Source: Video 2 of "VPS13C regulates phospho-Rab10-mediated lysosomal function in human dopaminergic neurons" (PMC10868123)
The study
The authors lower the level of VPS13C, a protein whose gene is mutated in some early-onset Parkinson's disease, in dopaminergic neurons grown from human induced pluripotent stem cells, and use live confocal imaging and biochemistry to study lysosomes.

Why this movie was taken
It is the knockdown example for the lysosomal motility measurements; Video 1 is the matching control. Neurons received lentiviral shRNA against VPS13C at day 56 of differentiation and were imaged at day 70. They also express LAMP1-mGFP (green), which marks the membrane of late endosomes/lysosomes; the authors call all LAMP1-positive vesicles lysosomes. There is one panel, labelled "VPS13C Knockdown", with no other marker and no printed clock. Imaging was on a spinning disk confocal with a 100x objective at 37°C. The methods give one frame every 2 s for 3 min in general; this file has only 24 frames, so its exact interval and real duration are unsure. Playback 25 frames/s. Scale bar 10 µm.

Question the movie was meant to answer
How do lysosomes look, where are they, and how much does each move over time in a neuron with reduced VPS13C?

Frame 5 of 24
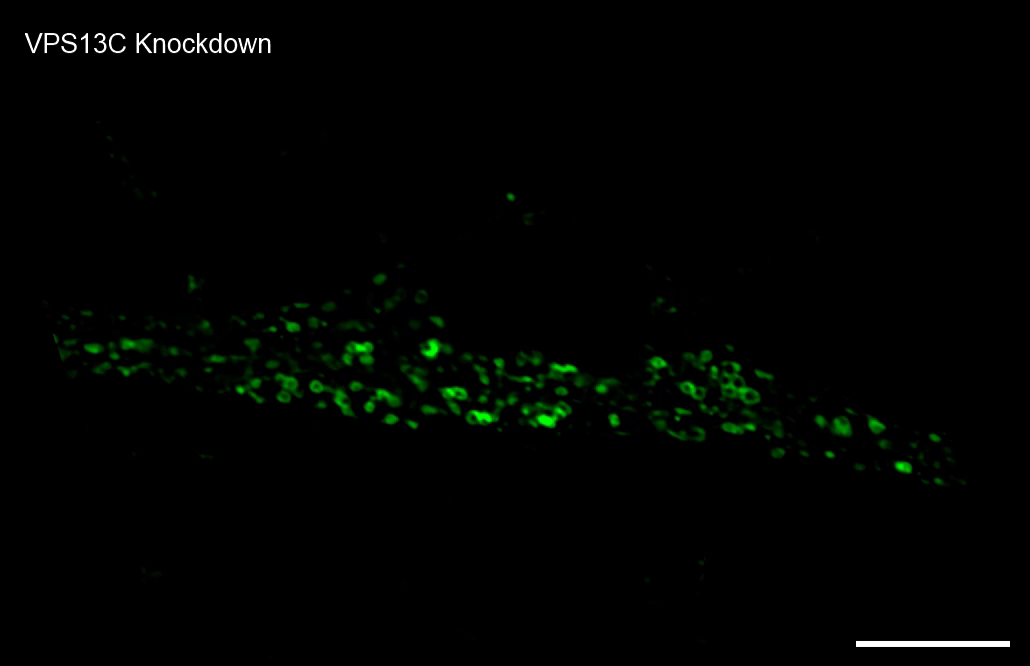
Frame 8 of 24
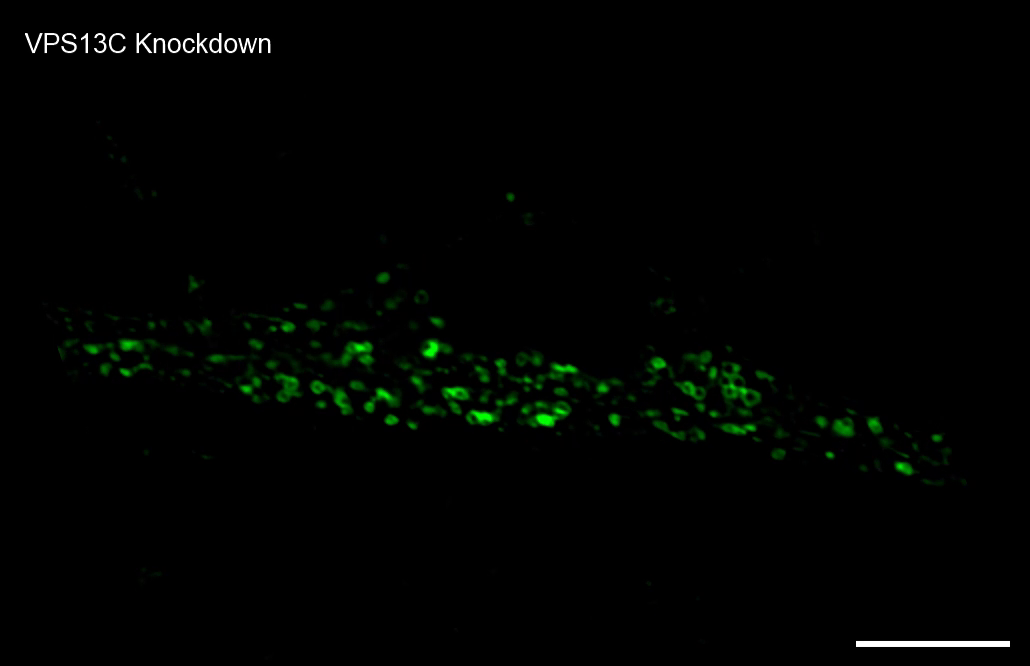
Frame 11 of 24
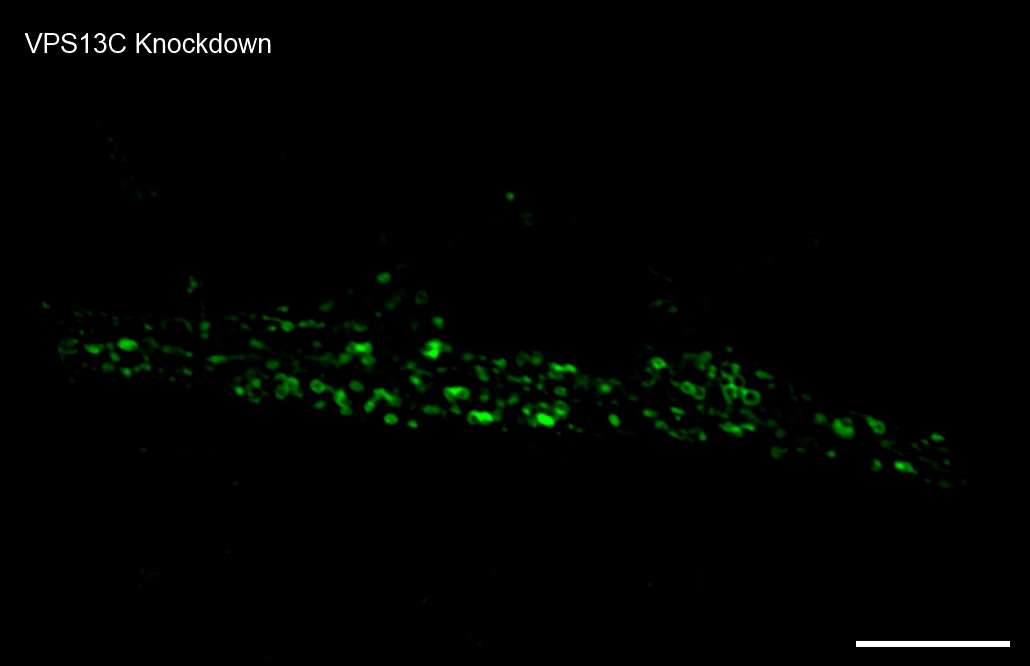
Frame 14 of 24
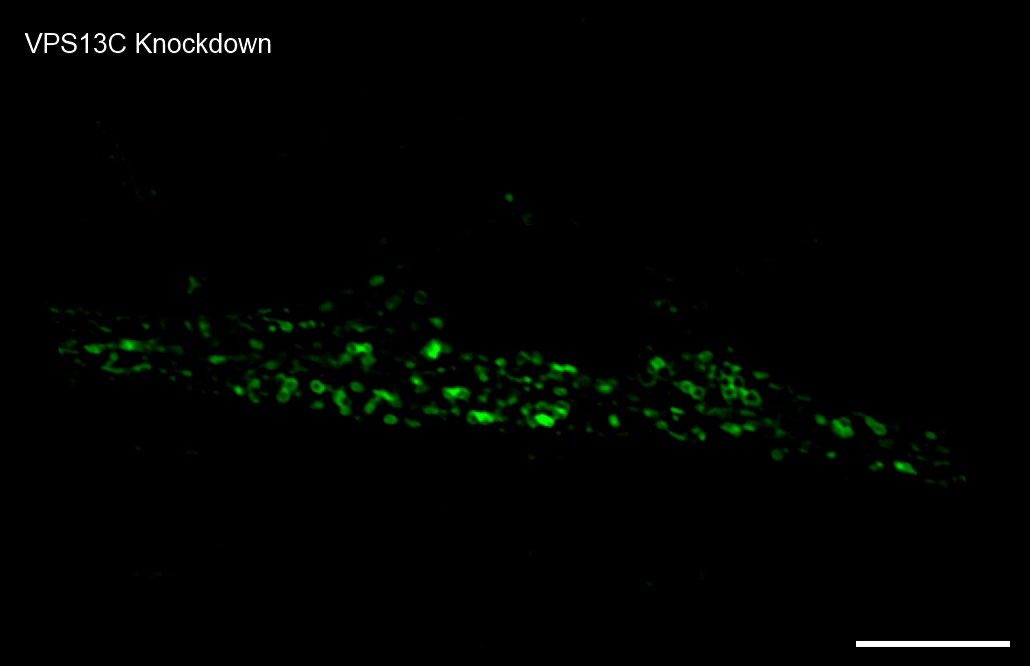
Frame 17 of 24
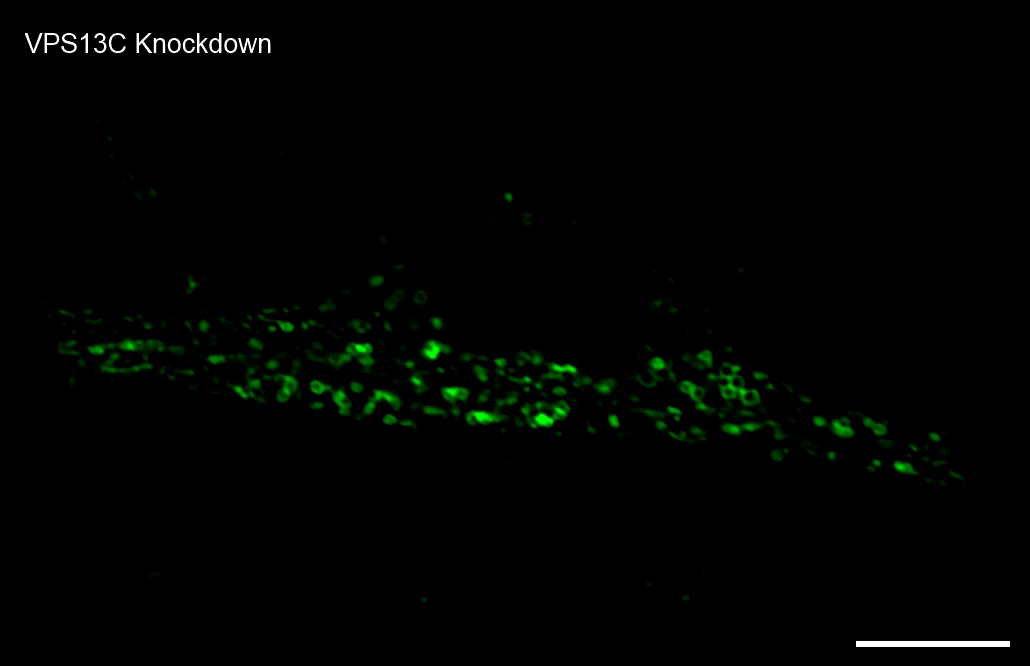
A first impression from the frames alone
A nearly immobile lysosome carries a tubule-like LAMP1 strand for 19 frames, then loses it in one interval. Seen: a stub appears by frame 5, lengthens stepwise to about 1 to 1.5 µm by frames 8-11, stays rooted at one point through frame 23, and is a short faint stub in frame 24 while the vesicle barely moves and tapers toward the old base. Known: in COS-7 cells microtubule motors pull tubules from stationary lysosomes. Inference: this lysosome can engage a motor enough to deform its membrane but not enough to move its body, so the body may be anchored. A long-lived tubule that does not resolve by scission could reflect altered membrane lipid supply when VPS13C is low, or could be normal.

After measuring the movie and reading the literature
A parked lysosome holds out a thin tubule
In one human neuron with little VPS13C, one lysosome that stops moving keeps a thin membrane-like arm extended, unbroken in 13-17 of the last 20 frames; similar arms also occur in control neurons, so the movie does not tie this to VPS13C loss.

What cannot be concluded comes first. The movie cannot show that this tubule depends on VPS13C. There is one knockdown and one control cell, control lysosomes carry similar strands, and the detector that favours the knockdown recovers pasted copies of the target 18 times in 30 there but only 9 in 30 in control. Nor can it show a motor, an anchor or continuous membrane: there is one green channel and no FRAP.

What is seen is one lysosome. At the upper-left margin of the cell body it splits from a smaller neighbour (frames 3-4) and puts out a stub in frame 5. The strand lengthens, rooted at one point through frame 23. It is unbroken to about 0.8 µm in 13-17 of the last 20 frames, depending on threshold. Traced length is 1.1-1.3 µm at frames 10-14 and 1.6-2.4 µm later, the longest values including a small carrier that touches the tip.

Two parts of the first description need correcting. The body is not still throughout: it jumps and shifts toward the strand, and parks only from frame 10 (SD 0.04 µm). The final 'loss' is partial: the distal strand dims, but a faint stub and puncta remain, and at a low threshold the path is still unbroken. Other strands do not dim, so focus is not the cause, but a single last frame cannot separate scission, retraction and fluctuation.

Of five automatic persistent detections in this cell, three look like strands and two do not. One of the three, on a parked vesicle, is a clear second example, though it fades with time; another may be a bridge between vesicles. In control, one slow lysosome shows a strand for about ten frames, and the paper's Fig. 2A and Fig. S5E show unmarked tails on or beside control lysosomes.

The best explanation is an ordinary lysosomal tubule on a parked body. The main rival is a row of carriers joined by denoising and deconvolution, helped by the gaps at stricter thresholds. If Fig. 3B's kymographs cover this movie, the strand lasted some 45-50 s (inference).

The source paper measures size, contacts and motility; the text I searched does not discuss lysosomal tubules. The nearest paper I opened, PMC10203878, already describes tubules leaving stationary lysosomes in COS-7 cells. What is left is a new setting. A useful next step is tubule lifetime per lysosome, corrected for body motion, across the authors' control and knockdown cells.

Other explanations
1) Row of small carriers or a neighbour touching the body, joined by blur and denoising (about 20%). FOR: carriers touch the tip in f14-16 and f19-21, beads remain in f24, gaps at stricter thresholds. AGAINST: one fixed root and narrow ridge for many consecutive frames (f10-18 at all thresholds). Missing test: FRAP or a lumen dye.
2) VPS13C loss prolongs tubules (about 8% as the cause; not exclusive with the main reading). FOR: 2-6 fixed-position detections in knockdown against 0-1 in control at seven settings. AGAINST: matched spike-in recovers 18 of 30 in knockdown but only 9 of 30 in control, so control is undercounted; 2 of 5 knockdown detections are false; control lysosomes move more (mask overlap after 8 frames 0.36 against 0.62), which defeats a fixed-position detector; control strands are visible in Video 1, Fig. 2A and Fig. S5E. 1 cell per condition.
3) Focus, drift or bleaching artefact (under 3%): rejected by checks.
4) Frame 24 as scission rather than retraction: undecidable from one last frame.

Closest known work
NEAREST, opened in passages: PMC10203878 (StARD9/NPC1). In COS-7 cells slender dynamic LAMP1/NPC1-positive tubules emerge from the surface of stationary late endosomes/lysosomes, microtubule dependent. Same: tubule from a parked body. Left as new: only that one is seen in a VPS13C-knockdown human dopaminergic neuron, with its time course.
PMC12459091 (JIP4/RILPL1; passages): opposing motors make metastable lysosomal tubules that extend and retract. Differs: LLOMe damage and LRRK2 expression.
PMC10002637 (RME-8/DNAJC13; passages): loss gives grossly elongated autolysosomal tubules in neurons, mouse cortical neurons included. Differs: gene; closest model for a scission-failure reading.
PMC5412567 (spastin/IST1; passages): failed ER-contact-driven endosomal tubule fission with enlarged lysosomes.
PMC12081312 and PMC13328759 (VPS13C and lysosome damage; word-searched): no passage on lysosomal tubules found.
PMC9437119 (untethering; passages): tethered lysosomes move less; no match on tubules.
PMC4585463 (abstract only): VPS34 inhibition prolongs lysosomal tubulation.

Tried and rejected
Drift, bleaching, focus: rejected. First body tracker (threshold 110) was unstable; replaced by a windowed centroid. Knockdown against control count of persistent strands: rejected as evidence. Spike-in recall was 6/20 in control, then 18/30 knockdown against 9/30 control in a matched run, with 1 and 0 hits in the same boxes unspiked. Candidates (481,357) and (721,370) inspected and dropped: an oval body beside a blob, and parts of a ring cluster. The (512,378) candidate runs between two vesicles and may be a bridge or an elongated vesicle. Control slow body: SD 0.08 and 0.04 µm in f10-24, so a control body can be nearly as still as the target.

